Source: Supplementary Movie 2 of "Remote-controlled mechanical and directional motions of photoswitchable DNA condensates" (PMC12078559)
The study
The authors build three-armed DNA nanostructures (Y-motifs) whose short single-stranded sticky ends can pair with each other, so that motifs can assemble into micrometre-scale condensates. Azobenzene, a compound that changes shape under ultraviolet (UV) or visible light, is inserted in the sticky ends. They test how light affects the state of this material. There are no cells.

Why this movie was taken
It is part of the basic description of how the azobenzene-carrying DNA responds to light at constant temperature. The sample, treated with UV beforehand, is irradiated with visible light (7.9 mW per square cm) at 56°C on a heating stage. Single-panel time-lapse confocal imaging; green is DNA, apparently stained with SYBR Gold, the dye the methods give for confocal work. The printed clock runs from 10:00 to 23:10, probably min:s; what its zero marks is not stated. Scale bar 200 µm. The exact azobenzene position is not stated for this movie.

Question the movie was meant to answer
Does the distribution or form of the DNA change during visible-light irradiation at constant temperature, and if so when and where in the field?

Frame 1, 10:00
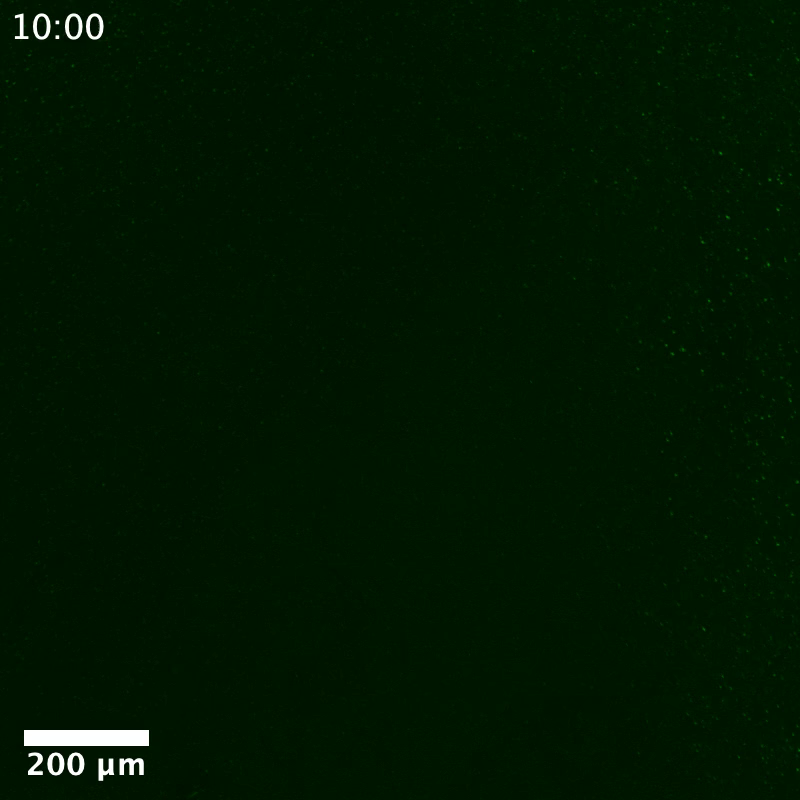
The material is a network of three-armed DNA motifs, each with short single-stranded sticky ends that hold it to its neighbours. Because every motif can bind up to three partners, many weak, reversible pairings can condense the DNA into dense droplets, while heat melts those pairings and disperses it. Azobenzene in the sticky ends adds a light switch: in other DNA systems, UV drives it to the bent *cis* form, which disturbs base stacking and weakens pairing, and visible light returns it to the flatter *trans* form, which usually permits stronger pairing. At 56°C, probably between the melting points of the two states, visible light might therefore trigger assembly without cooling.

At 10:00 most of the DNA appears dispersed, as expected after UV: the field is dim and nearly uniform, and the stain probably still labels the duplex arms of free motifs. Some DNA has already gathered into puncta only a few micrometres across, densest toward the right side, with fainter ones at the upper left and almost none in the centre. These could be newly nucleated condensates or remnants that survived UV; one frame cannot decide, nor show how long visible light has been on. Their uneven distribution may reflect local temperature or light dose, or a tilted focal plane catching settled particles only in places.

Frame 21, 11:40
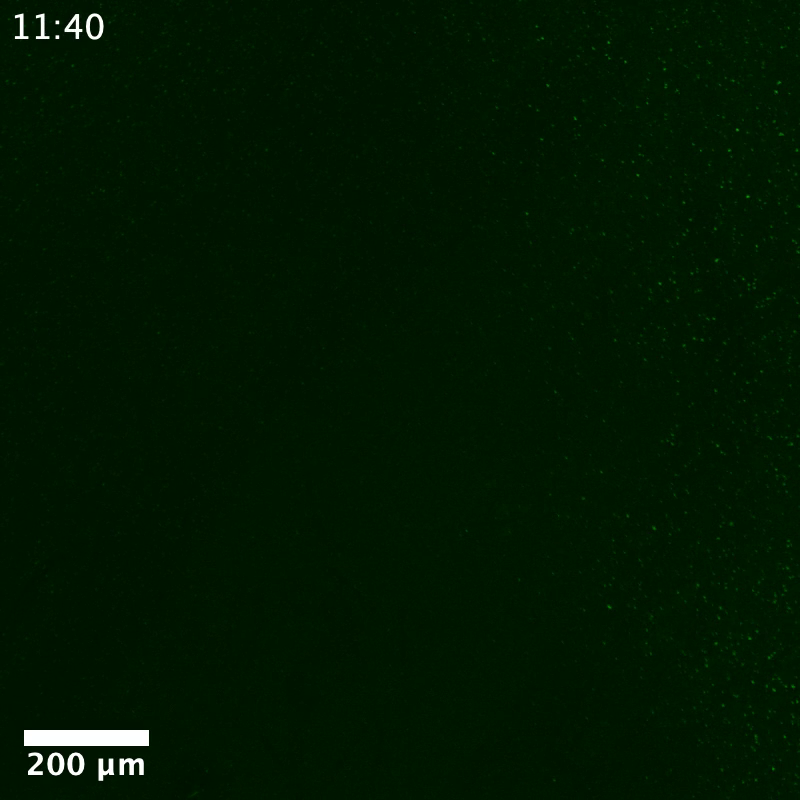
More of the DNA now sits in puncta, and the gain is concentrated on the right. There clear puncta rise by roughly 60%, with isolated ones now reaching toward the centre, while the left and centre stay mostly dispersed. Because temperature is constant, the simplest reading is that visible light is returning *cis* azobenzene to *trans*, which would strengthen sticky-end pairing and let free motifs nucleate and join clusters. The isomers themselves are not visible here.

Recognisable puncta on the right spread outward like a fan: all head toward the right edge, the upper ones also rising and the lower ones sinking, typically by 20-35 µm at about 0.4 µm/s. They seem to carry the trace of a flow leaving the centre of the field, perhaps convection on the heating stage. The populated zone widens toward the centre, against that flow, so in-plane carriage does not produce it; new assembly could, or condensates entering focus from above or below. The faint puncta on the left hardly move at all and are probably stuck to the glass, so they could be remnants.

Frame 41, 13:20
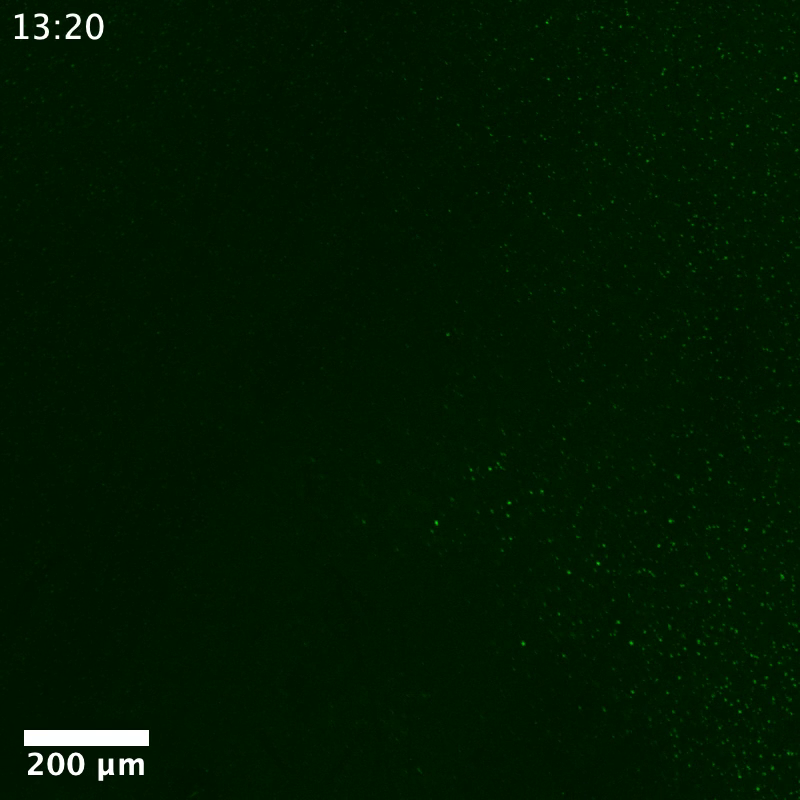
The DNA keeps condensing at constant temperature, and the populated zone has advanced from the right into the centre. By 12:30 faint puncta had appeared right of centre, where at 11:40 the DNA was nearly all dispersed. Over the next 50 s several brightened almost in place, and others appeared around them. That fits clusters recruiting free motifs as *trans* azobenzene probably accumulates, but newly seen puncta typically also sharpen as they brighten, so condensates settling or rising into focus fit as well.

The outward fan persists: trackable puncta on the right move some 10-30 µm, mostly rightward and away from the centre, upper ones rising and lower ones sinking. The puncta that appeared right of centre lie near the middle of this fan, where in-plane flow is weak, which is a simple reason for their small movement. The zone has grown upstream by about 150-300 µm, so sideways transport does not explain it, though a fan-like flow must be fed from above or below the focal plane and could deliver condensates that way. The puncta stay a few micrometres wide without clear fusion. The left remains mostly dispersed, perhaps slightly warmer or less illuminated.

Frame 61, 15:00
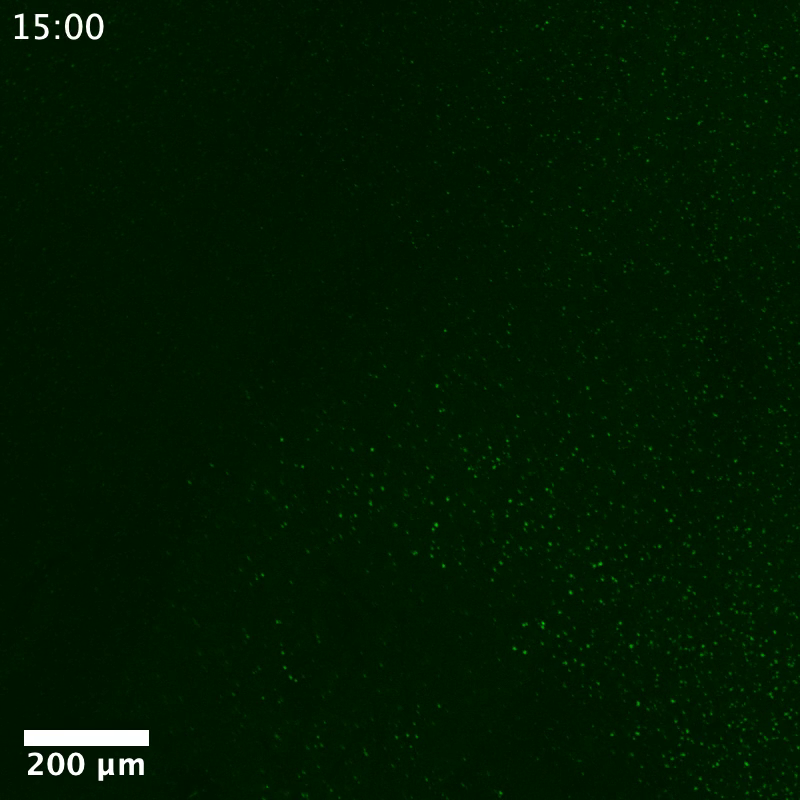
The DNA has condensed across the centre and into the lower left-of-centre, making this the largest spread of assembly so far. By 13:40-13:50 faint puncta appeared well ahead of the earlier boundary. By 15:00 the populated zone reaches roughly 300-400 µm farther left, in patches rather than as a smooth front.

Puncta near the centre hardly moved, but those around it drift outward on every side, and the new ones on the left drift left at about 0.3 µm/s. The flow therefore runs in the direction of the advance here, unlike on the right. It is still too slow: the zone moved about ten times faster than the puncta did. More likely, motifs there are now crossing the assembly threshold too, later than on the right because of a small difference in temperature or light dose, or condensates formed out of the focal plane are arriving there later.

The gain is mainly in number: puncta stay a few micrometres wide, and close pairs show no clear fusion. That suggests many small clusters sharing the available motifs. The upper left remains mostly dispersed.

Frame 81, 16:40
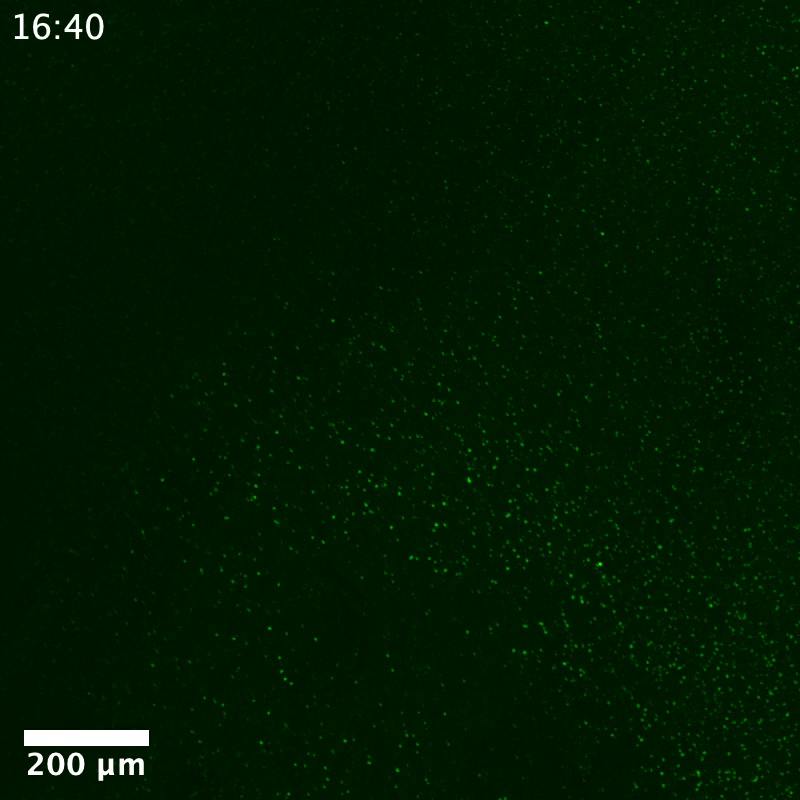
The DNA is still assembling, and the condensing zone has widened gradually rather than in one burst. Clear puncta increase by about a third. They now fill the left-of-centre and extend upward through the centre, where motifs were mostly dispersed at 15:00. The recognisable boundary has moved by roughly 150-250 µm, with fainter puncta beyond it.

The condensates spread out from a quiet hub right of centre. Those on the left and lower left drift outward by typically 10-20 µm, at about 0.3 µm/s, while many on the right now hold their places. The drift is several times too slow to carry the boundary, so either motifs are newly crossing the assembly threshold there as *trans* azobenzene probably builds up, or condensates are settling toward the glass while the flow spreads them. Newly seen puncta usually start dim and moving, then sharpen and slow over about 100 s, which fits such settling.

One close pair right of centre, distinct at 15:00, is now in contact and brighter, but still lobed, so fusion is not yet complete if it is happening. Elsewhere the gain is in number, not size. Assembly remains uneven: the upper left is mostly dispersed, and a sparse patch persists below the centre.

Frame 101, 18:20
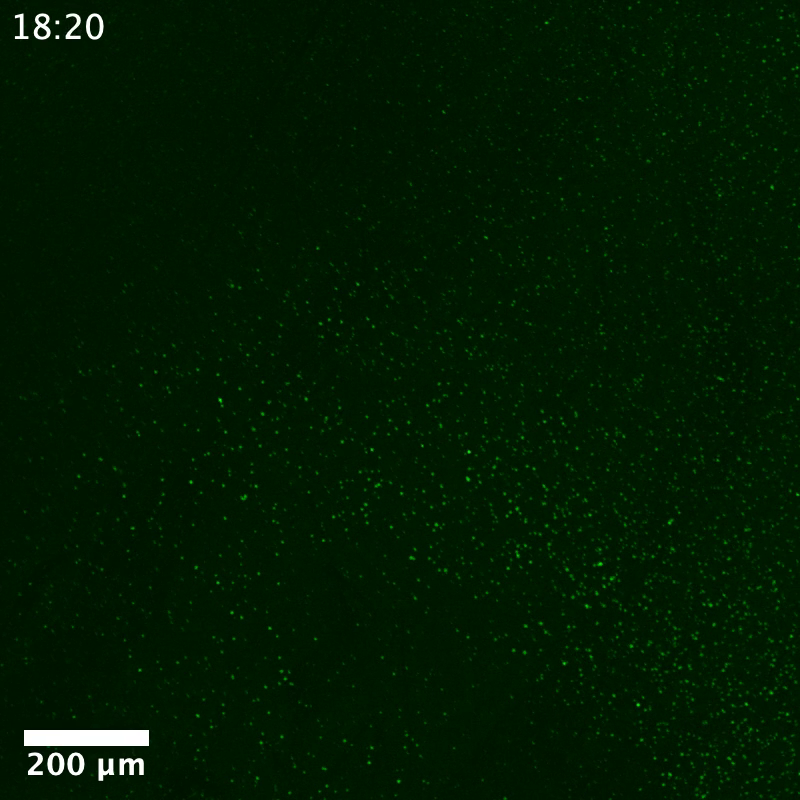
The DNA continues to condense at constant temperature, with assembly now reaching thinly to the left edge. Puncta occupy a strip roughly 150-250 µm wide beyond the 16:40 boundary, and fainter ones extend up from the centre. The gain builds over the whole interval, so motifs there are probably crossing the assembly threshold later than on the right, still consistent with a slight temperature or light-dose gradient, or condensates made elsewhere are arriving there last.

The newest condensates on the left still drift outward, typically by about 15 µm, whereas about half of the older lower-left ones and more than half of those on the right now stay within a few micrometres. Condensates thus seem to move first and then hold, probably as they settle and stick to the glass. This behaviour moves leftward with the populated zone.

The touching pair right of centre gained a separate, smaller neighbour on one side around 17:30, while the original two became somewhat more compact. They may be fusing slowly, although overlap at this resolution cannot be excluded. Puncta remain small, and most lasting change is in number and extent. The far upper left and the patch below the centre remain sparse.

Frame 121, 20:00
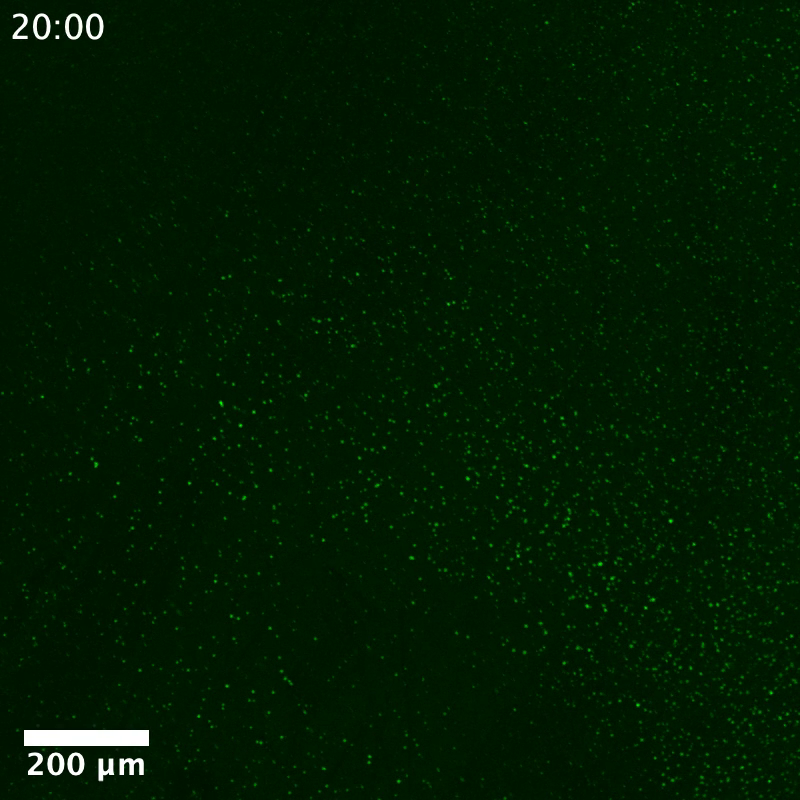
The DNA is still condensing at the trailing side of the field, while puncta number on the right rises only slightly, by about 7%. Puncta have become denser at the left edge, and many have appeared roughly 200-300 µm further into the upper left. Motifs there are probably crossing the assembly threshold last. On the right, assembly may be nearing a local balance between free and condensed DNA, although exchange through the focal plane could hide continued growth.

Most trackable puncta in the centre and on the right now hold their places, but those on the left still drift outward by about 10 µm, so condensates continue to move before they come to rest. On the left, several such moving condensates met between about 18:40 and 19:10 and stopped together as a bright, still lobed cluster.

Right of centre, two condensates touched at 18:20 and became one round body by 18:40, about twice as bright as the one there before, and it stayed so through 20:00. This is the clearest fusion so far, and rounding within tens of seconds fits a liquid; exact vertical overlap is now less likely. Coarsening is otherwise slight, and the patch below the centre is still sparse.

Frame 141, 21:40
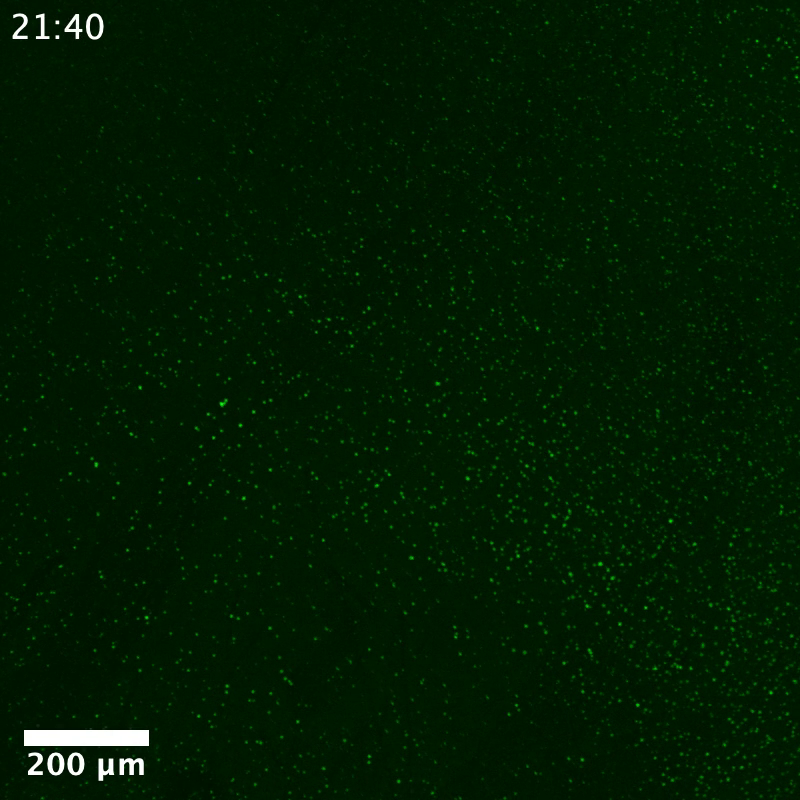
The DNA is still condensing where assembly started last, while the right appears to hold a rough steady state. Small puncta have become more numerous along the left side and now extend roughly another 150-250 µm into the upper left, so motifs there are probably crossing the assembly threshold as *trans* azobenzene builds up. The increase is gradual, about 10% over the field. Most older puncta in the centre and lower left keep their places, whereas those in the upper left still drift outward before coming to rest, so settling onto the glass may also supply the new ones.

On the right, most puncta that can be followed also stay put, and their overall number barely changes. Free motifs there may be nearly in balance with condensed ones, although movement of other condensates through the focal plane could mask slow growth.

One bright, already two-lobed condensate left of centre collected two drifting neighbours, one by 20:30 and another around 21:00, and nearly doubled in total brightness. It still looks lobed at 21:40, so these condensates have joined without rounding into one droplet. Contact alone therefore does not ensure quick fusion, perhaps because each body is held by the glass.

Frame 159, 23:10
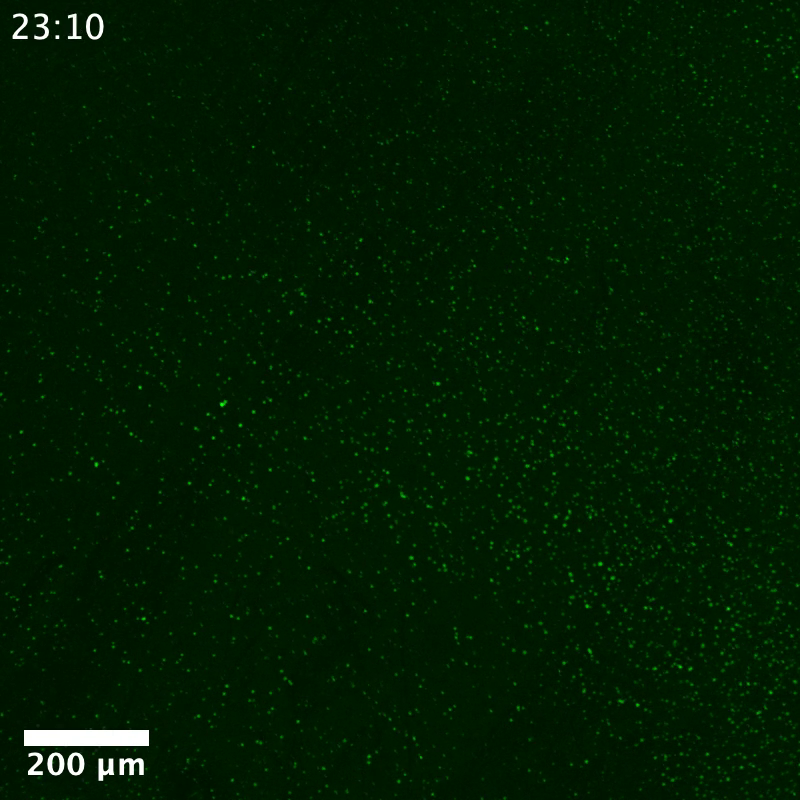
The DNA is approaching a steady distribution, with condensation slowing across most of the field: clear puncta rise by only about 3% in these 90 s. Small, faint puncta still become slightly more numerous in the upper left, where motifs probably reached the assembly threshold last and condensates are still drifting outward. Elsewhere number and brightness change little, suggesting that free and condensed motifs are near balance, though the supply of new *trans* azobenzene could also be running down. The diffuse signal between condensates has not fallen, so depletion of free motifs cannot be read from it; glow from condensates out of focus may hide it.

Most bright condensates in the centre, right and lower right keep their places. They have probably settled on the glass, while some fainter neighbours still move or pass through focus. Immobility would limit collisions and may explain why condensates stay small: the joined cluster left of centre remains lobed.

Overall, DNA in this plane went from mostly dispersed to widely condensed at constant temperature, starting on the right and spreading left. Without a dark control here, light as the cause remains an inference.

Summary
Three-armed DNA motifs bind one another through weak, reversible sticky-end pairing. When that pairing is strong enough at a given temperature, free motifs condense. Visible light should return azobenzene from *cis* to *trans* and, as with most azobenzene placements in DNA though not all (PMC6271114), strengthen pairing; the movie shows the DNA but not the isomers.

At 10:00 most DNA was dispersed, with puncta mainly on the right and faint, immobile ones at the upper left. By 13:20 condensates had reached right of centre, and by 15:00-16:40 the centre and lower left. They reached the left edge thinly by 18:20 and the upper left by 20:00-23:10, while the right changed little after about 20:00. Clear puncta rose about sixfold. Throughout, condensates drifted outward from a hub near or right of the centre at 0.3-0.45 µm/s, and most then slowed and stayed put, probably on the glass. The populated zone advanced at about 2-3 µm/s, first against this flow on the right and then with it on the left, so sideways transport does not explain the spread. Local assembly, or arrival into focus by settling, does. Condensates stayed a few micrometres wide, with only rare clear fusion.

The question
Yes: the DNA changes from mostly dispersed to many small condensates during the recording, starting on the right and spreading left in patches. Comparing 10:00, 13:20, 16:40 and 20:00 shows this clearly; 23:10 shows slower change and a wide but still uneven distribution. The movie therefore answers when and where clearly within this focal plane, but only partly for the whole sample, because settling and flow also change what is in focus, and the diffuse signal does not fall as condensates appear. Some puncta were already present at 10:00, so the onset is not captured. Visible light as the cause is not tested here: there is no dark control, and the clock's zero is unstated.

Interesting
First, condensates fan out from one hub, and those at the edge of the populated zone move most while those behind it rest. A flow spreading along the glass could deliver condensates that settle, or a slight temperature or light gradient could make motifs cross the threshold at different times. The order and the outward motion are clear, the cause a guess. Z-stacks, maps of temperature and light dose, or rotating the sample would separate these.

Second, condensates multiply but barely coarsen, although they can fuse. Two right of centre touched at 18:20 and were one round body by 18:40, as a liquid would do, yet a cluster left of centre that gathered neighbours by 20:30 and 21:00 was still lobed at 23:10. Adhesion to the glass may limit collisions and rounding. I am fairly sure coarsening is slight, but unsure why. Passivated glass and photobleaching recovery would test this.

Third, the faint upper-left puncta at 10:00 dim steadily in place, to about two thirds by 16:40 and half by 22:00. They could be remnants dissolving, but settled condensates elsewhere dim at a similar rate, so dye bleaching may be enough. A dark control, imaged at intervals, would distinguish them.

